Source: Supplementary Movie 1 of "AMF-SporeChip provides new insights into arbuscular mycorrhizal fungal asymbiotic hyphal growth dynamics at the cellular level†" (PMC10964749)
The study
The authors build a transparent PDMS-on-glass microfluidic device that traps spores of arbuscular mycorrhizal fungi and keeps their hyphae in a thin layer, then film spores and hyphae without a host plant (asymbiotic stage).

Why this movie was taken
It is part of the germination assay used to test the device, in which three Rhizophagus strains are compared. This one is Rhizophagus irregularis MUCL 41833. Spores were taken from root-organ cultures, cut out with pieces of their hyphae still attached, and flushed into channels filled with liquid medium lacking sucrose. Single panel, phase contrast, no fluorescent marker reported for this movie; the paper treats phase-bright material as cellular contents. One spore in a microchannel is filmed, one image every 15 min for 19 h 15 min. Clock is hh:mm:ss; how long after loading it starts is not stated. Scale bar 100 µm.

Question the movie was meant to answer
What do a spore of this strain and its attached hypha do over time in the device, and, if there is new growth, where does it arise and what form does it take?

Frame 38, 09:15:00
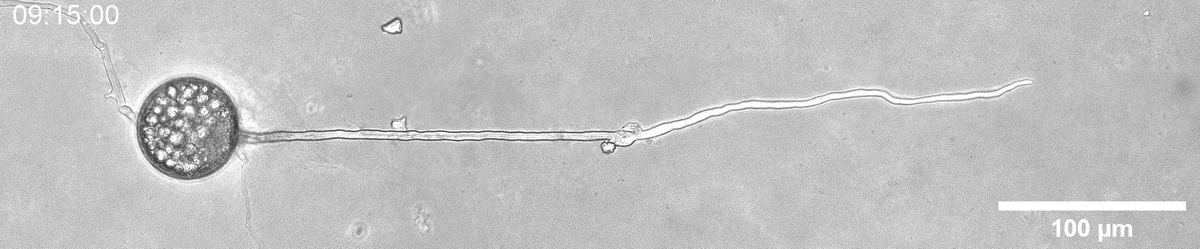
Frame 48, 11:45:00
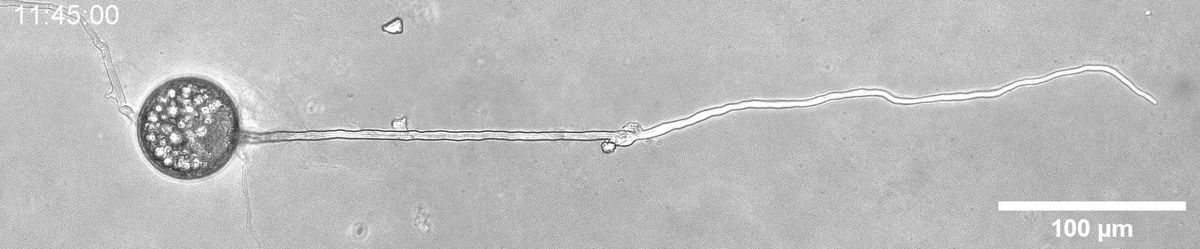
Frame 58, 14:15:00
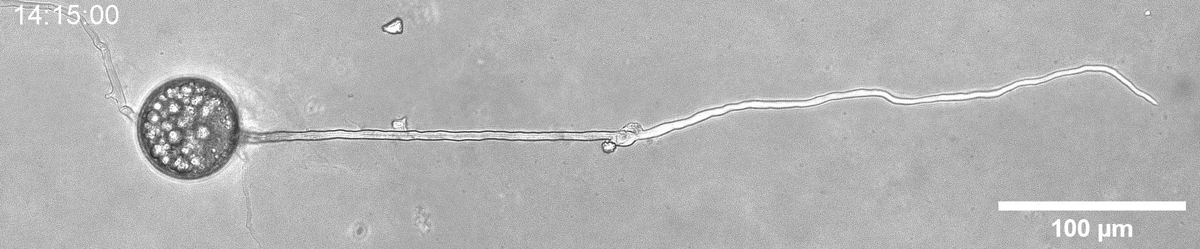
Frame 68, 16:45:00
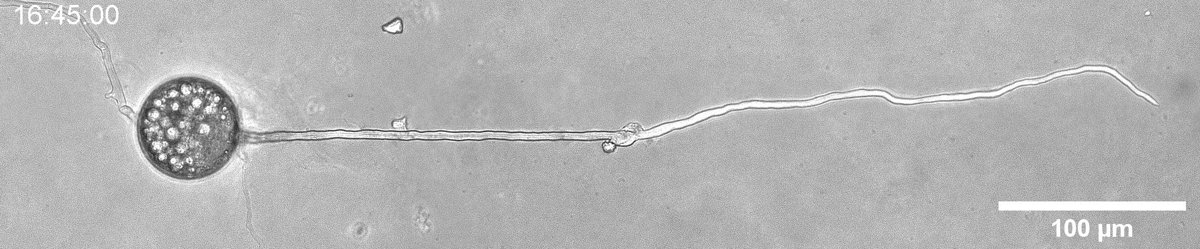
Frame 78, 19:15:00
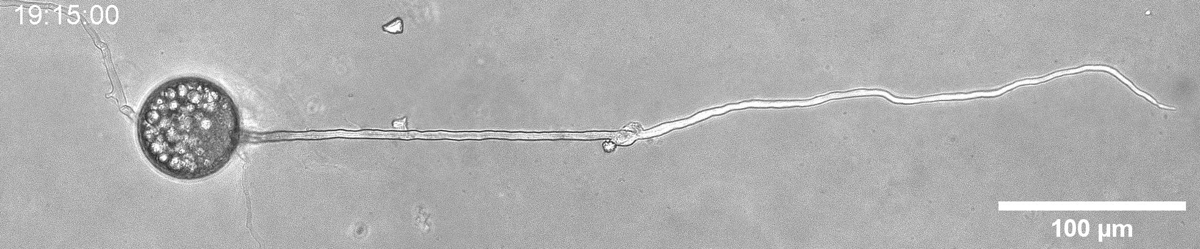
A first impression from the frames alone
A fast-growing tip stops abruptly for about seven hours, keeps its cytoplasm, then restarts from the same apex. Seen: after its fastest growth (45-48 µm/h by the notes) the apex stops near 11:00 and stays nearly still until about 18:00. The tube remains phase-bright, unbranched and without a visible septum, and it then extends again by 19:15. Established: host-deprived AM hyphae often stop, withdraw cytoplasm and septate, or branch behind a failed tip. Inference: this is a third state, a reversible standby that keeps the lumen filled. Reserves look ample and the stop falls within one or two frame intervals, so a switch or loss of tip organisation fits better than gradual exhaustion.

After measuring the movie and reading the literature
Fungal thread pauses six hours, then regrows
A young thread of a root-symbiotic fungus, growing from its spore with no plant present, stopped within about half an hour at its fastest speed, stayed full and unbranched for about six and a half hours, and then grew on from the same tip through a narrow neck.

What could not be tested comes first: the cause. One hypha is growing in view, and there is no wall, vesicle or septum label, no depth information and no temperature log.

The observation itself holds. The new hypha from this Rhizophagus irregularis MUCL 41833 spore speeds up to 45-49 µm/h, then falls to 33, 5 and zero within two to three frame intervals around 11:00. For about 6.5 h its front moves less than 1 µm. The tube stays bright, with no branch and no visible septum behind the tip, although its filling becomes slightly less even far from the base. The spore's contents keep moving, least around the stop and more later. This is neither frozen imaging nor a dead spore, and it does not look like the cytoplasmic retraction featured in the paper.

In close-up, the rounded apex tapers during the pause. At 17:45-18:00 a knob pushes out of it and lengthens at about 20 µm/h, joined by a neck about 1.8 µm wide against about 2.7 µm behind. This suggests a smaller growth site set up in the old tip, but the widths are near the resolution limit, and a thin septum at the neck is possible.

Fig. 6 extends the story: its 26 h panel shows the same spore and kinks, with the hypha roughly 300 µm beyond the pause site. The site is open channel, so no side wall caused the stop; roof or floor contact remains possible.

Two of five other movies opened show the same kind of event, both in strain 43194. In Movie 7 an upper hypha stands still for 6.7 h, restarts from its apex and later meets another hypha; in Movie 13 the main hypha halts for about 4 h and restarts. The other 41833 movie viewed, as stills, showed none. In Movie 7 one hypha restarts while another is paused, so those pauses are tip by tip; that does not settle the main movie. A clear neck appears at one of four restarts inspected.

The paper reports the kind. Fig. 5c plots same-apex arrests of about 2-4 h before fusion, and the text describes hyphae that freeze for tens of hours without retracting. It does not mention this pause, and Fig. 2a ends inside it. The 'third state' reading is partly supported: a reversible, filled standby is real, but not new, and a switch or loss of tip organisation is untested.

What remains is one case: a 41833 hypha with no visible partner can also stop and go. Counting pauses and necks across many isolated hyphae would show whether this matters.

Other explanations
1. Chip-wide disturbance (temperature, oxygen, medium), about 13%: untestable in the main movie, which has one growing tip; the spore-motion minimum near the stop is weakly in its favour. Against, from another strain and run only: in Movie 7 one hypha restarts (frame 24, 7:40) during another's paper-plotted pause (about 390-555 min). The stage was set to 27 °C.
2. Contact with roof or floor, about 10%: no z data. A side obstacle is unlikely, since Fig. 6 shows open channel at the pause site.
3. Pause before anastomosis, about 4%: no partner seen in the movie or in Fig. 6 at 26 h; a diffusible cue from outside the field is untested.
4. Retraction and reversal (Fig. 7), under 3%: no dark lumen or septum behind the neck, but 15-min frames and this resolution could miss a very short septated tip.
5. Imaging artefact: excluded by moving spore contents, drift controls and visible regrowth.
6. Reserve exhaustion: argued against by the stop at top speed and later regrowth.

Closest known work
PMC10964749 (source paper; the only paper opened). Same: reversible same-apex stop-and-go before anastomosis (43194), and frozen tips that stay filled and later retract. Left as new: one 41833 hypha with no visible partner that pauses about 6.5 h and resumes, with a neck. Even the length is not special: an unplotted hypha in Movie 7 stood 6.7 h. Seen only as search listings, not opened: PMC4288973 (daily growth rhythm of AM hyphae in soil) and PMC8262946 (tips in narrow channels). Eight searches gave nothing closer; older AM germ-tube literature is mostly not open, so absence is weak evidence.

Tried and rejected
Frozen or repeated frames, drift and focus: rejected. Retraction or septum behind the neck: none at this resolution. Spore-wide shutdown: rejected, contents keep moving, though least near the stop. Neck as a general restart mark: not supported, 1 of 4 (in Movie 7's lead hypha a narrowing forms during growth at frames 33-36, not at its pause site). Uniformly thinner new tube: not supported by the widths. A new third state: rejected as new, since the paper describes filled frozen tips and stop-and-go restarts.

